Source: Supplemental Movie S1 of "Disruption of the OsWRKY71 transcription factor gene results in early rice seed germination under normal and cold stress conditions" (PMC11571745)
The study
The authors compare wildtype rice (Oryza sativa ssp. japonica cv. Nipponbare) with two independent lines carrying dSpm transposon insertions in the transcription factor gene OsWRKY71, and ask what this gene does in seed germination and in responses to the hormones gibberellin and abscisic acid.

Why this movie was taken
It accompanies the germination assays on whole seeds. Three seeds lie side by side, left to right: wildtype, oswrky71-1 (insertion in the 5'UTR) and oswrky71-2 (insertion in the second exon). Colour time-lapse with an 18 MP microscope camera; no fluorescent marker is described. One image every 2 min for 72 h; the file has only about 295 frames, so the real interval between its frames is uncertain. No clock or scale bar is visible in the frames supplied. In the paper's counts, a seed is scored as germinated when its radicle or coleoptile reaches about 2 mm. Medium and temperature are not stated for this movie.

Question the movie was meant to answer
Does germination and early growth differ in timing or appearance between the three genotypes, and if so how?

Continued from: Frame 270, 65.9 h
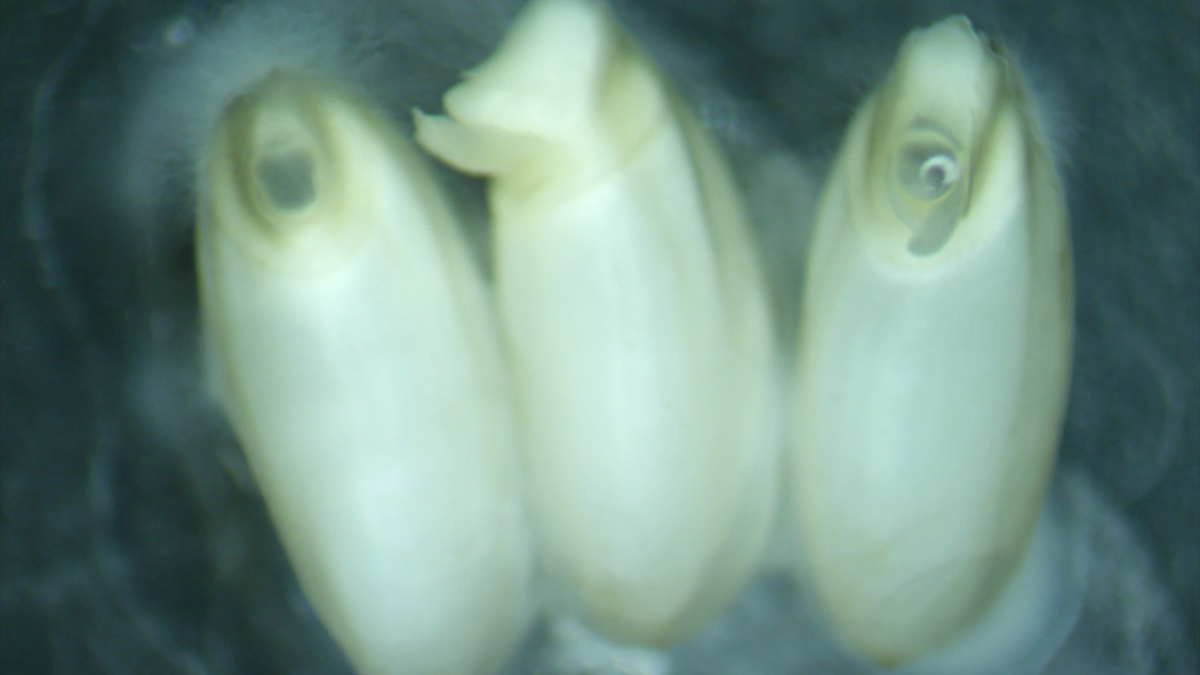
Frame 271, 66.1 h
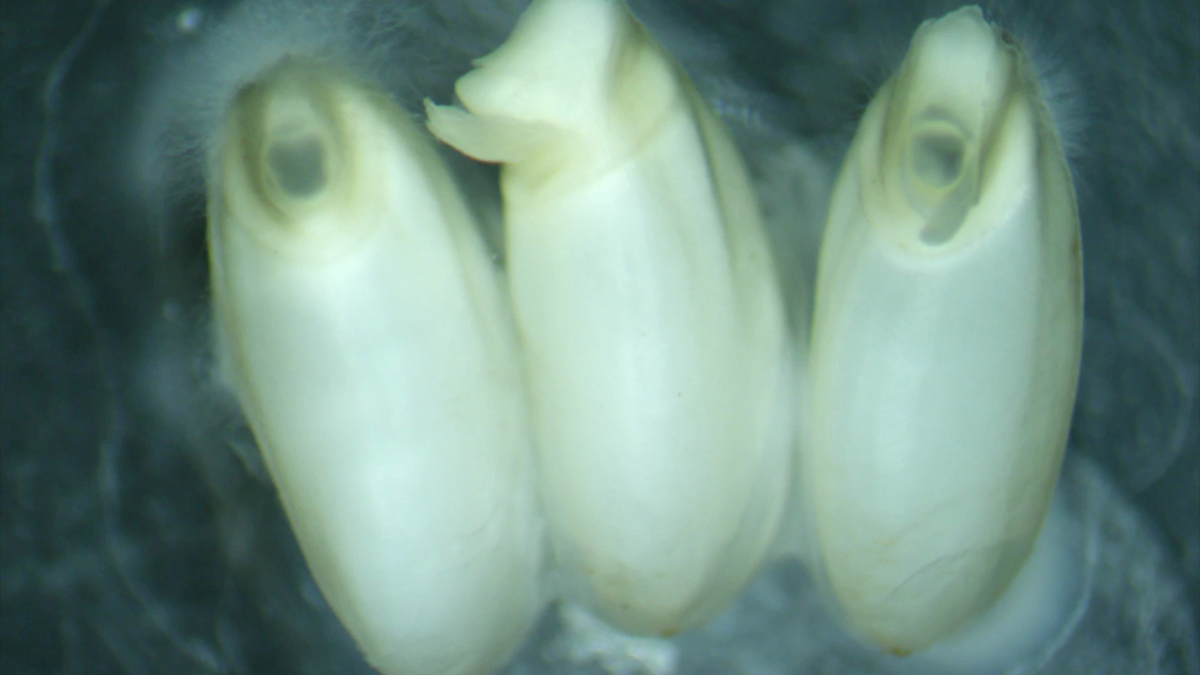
None of the three axes has measurably grown over these few minutes. The grains and the marks around them shift together, and sharper focus makes embryo edges and surface threads clearer. Relative to their grains, the oswrky71-1 flap and white tissue and the wildtype grey patch keep their form.

The bright ring inside the oswrky71-2 disc has vanished, while the disc, its pale rim and the grey groove below remain. Such rapid loss supports a gas bubble that escaped or burst, perhaps when the preparation moved, and fits a wet hollow better than a solid swelling coleoptile, though wet tissue below the bubble could still be part of the axis.

Separate threads now stand out within the haze already present around the wildtype embryo end and the oswrky71-2 flank. Better focus explains their sudden clarity, so this is not new growth. Curved, tangled strands reaching well beyond the grain look more like fungal hyphae than the short hairs of a coleorhiza. The genotype comparison is unchanged, and no axis clearly reaches 2 mm.

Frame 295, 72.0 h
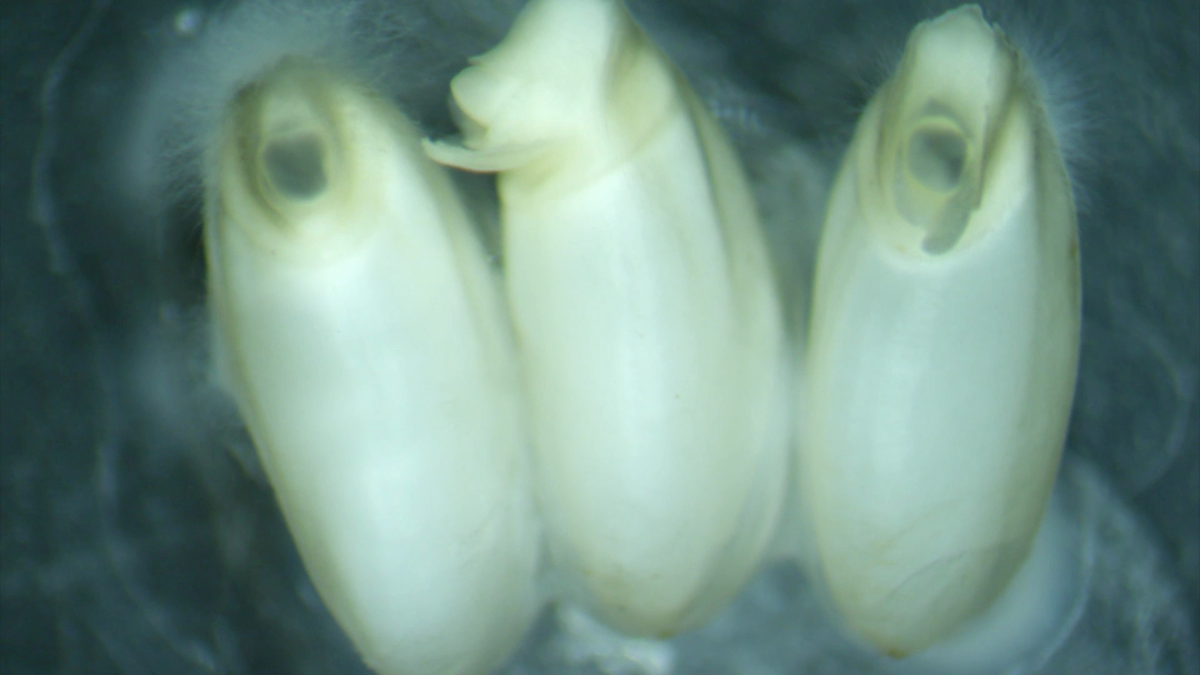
The torn oswrky71-1 covering keeps folding back from the embryo, while no axis clearly lengthens. Between about 67 and 72 h the flap swings steadily toward the endosperm and looks thinner, probably because it has turned edge-on or curled. The cleft deepens, and the white tissue stands out as a rounded knob that advances by less than 1% of grain length. A smooth translucent lobe is uncovered under the knob, in the cleft on the coleoptile side. It may be the coleoptile, or fluid held between knob and flap; it lies where the grey discs lie in the other two grains.

The grey wildtype patch keeps its size but goes on darkening. In oswrky71-2, the grey groove widens slightly and joins the disc more openly, which favours a wet hollow over a lengthening coleoptile. The threads on its flank become denser and reach farther down the grain, as growing hyphae would.

By the end, both mutants had ruptured a few hours before wildtype, but no growing lead developed. Judged against typical rice grain length, no visible projection reaches 2 mm, although the oswrky71-1 tip is cut off by the field edge. This is slow: in other work Nipponbare germinated within two days at about 28 °C (PMC8567703), and submerged rice still put out a coleoptile at about 25 h (PMC9372499). Cool conditions or contamination may have limited growth. These single grains cannot settle OsWRKY71's role.

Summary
A rice grain is an embryo fed by a starchy endosperm. Water restarts the embryo, and its axis must then expand and break its covering. In other work, gibberellin promotes this and the release of reserve-digesting enzymes, while abscisic acid opposes it.

All three dry grains began imbibing early. Their endosperms developed sharp milky zones by 3.2 h, wildtype and oswrky71-1 from about 0.7–1.0 h, probably fissures, which softened into even opacity between about 7 and 27 h as water spread. The embryos plumped early, then changed little until the oswrky71-1 midline paled abruptly at 24.0–24.2 h and local bulges appeared in both mutants by about 27–29 h. The oswrky71-1 covering nicked at about 37 h and gave way at 38.9–39.2 h; a ragged split showed in oswrky71-2 from about 37–38 h; wildtype's covering tore at 41.9–42.4 h.

Afterward the oswrky71-1 flap folded back, uncovering a rounded white knob with a translucent lobe beneath it by 72 h. Grey discs formed in wildtype and oswrky71-2. The oswrky71-2 tip rose by roughly 6–7% of grain length after 22.5 h, fastest around its split. Threads, probably fungal, spread around wildtype and oswrky71-2 from about 55–62 h. No visible axis clearly reached 2 mm. Starch digestion was never demonstrated.

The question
The movie answers only partly. Both mutant coverings were torn by 40.7 h while wildtype was still closed, which fits OsWRKY71 restraining germination. Wildtype opened only about 3 h after the oswrky71-1 flap gave way, however, and resembled oswrky71-2 by 52.7 h. Appearance also differed, with a flap and knob in oswrky71-1 and a lengthwise split with a grey disc in the other two, but oswrky71-1 is seen from the side, its tip leaves the field, and wildtype faces the camera. With one grain each, uncertain timing, probable contamination and no clear 2 mm emergence, germination timing and a gene effect remain unsettled.

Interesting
1. The endosperms gained sharp, stepwise milky zones by 3.2 h. They probably fissured as wet outer tissue swelled against a dry core, perhaps speeding water entry. I am fairly confident of fissuring, but not of its effect. X-ray microtomography and water-uptake curves in intact and pre-cracked grains would test this.

2. The grey discs occupy roughly the place where the side-viewed oswrky71-1 embryo shows its translucent lobe at 72 h. Both could be coleoptiles, although a bubble lost from the oswrky71-2 disc at about 66 h suggests fluid in a wet hollow. My confidence is low. Side-view imaging and longitudinal sections would decide.

3. Fine threads grew around the wildtype embryo end from about 55 h and the oswrky71-2 flank from about 58–62 h. They root on the outer grain while the exposed axes stay bare, which favours fungal hyphae that might slow the axes; coleorhiza hairs would cover the embryo surface and do not form under water (PMC8567703). My confidence is moderate. Chitin staining, microscopy of the thread bases and surface-sterilised controls would separate them.

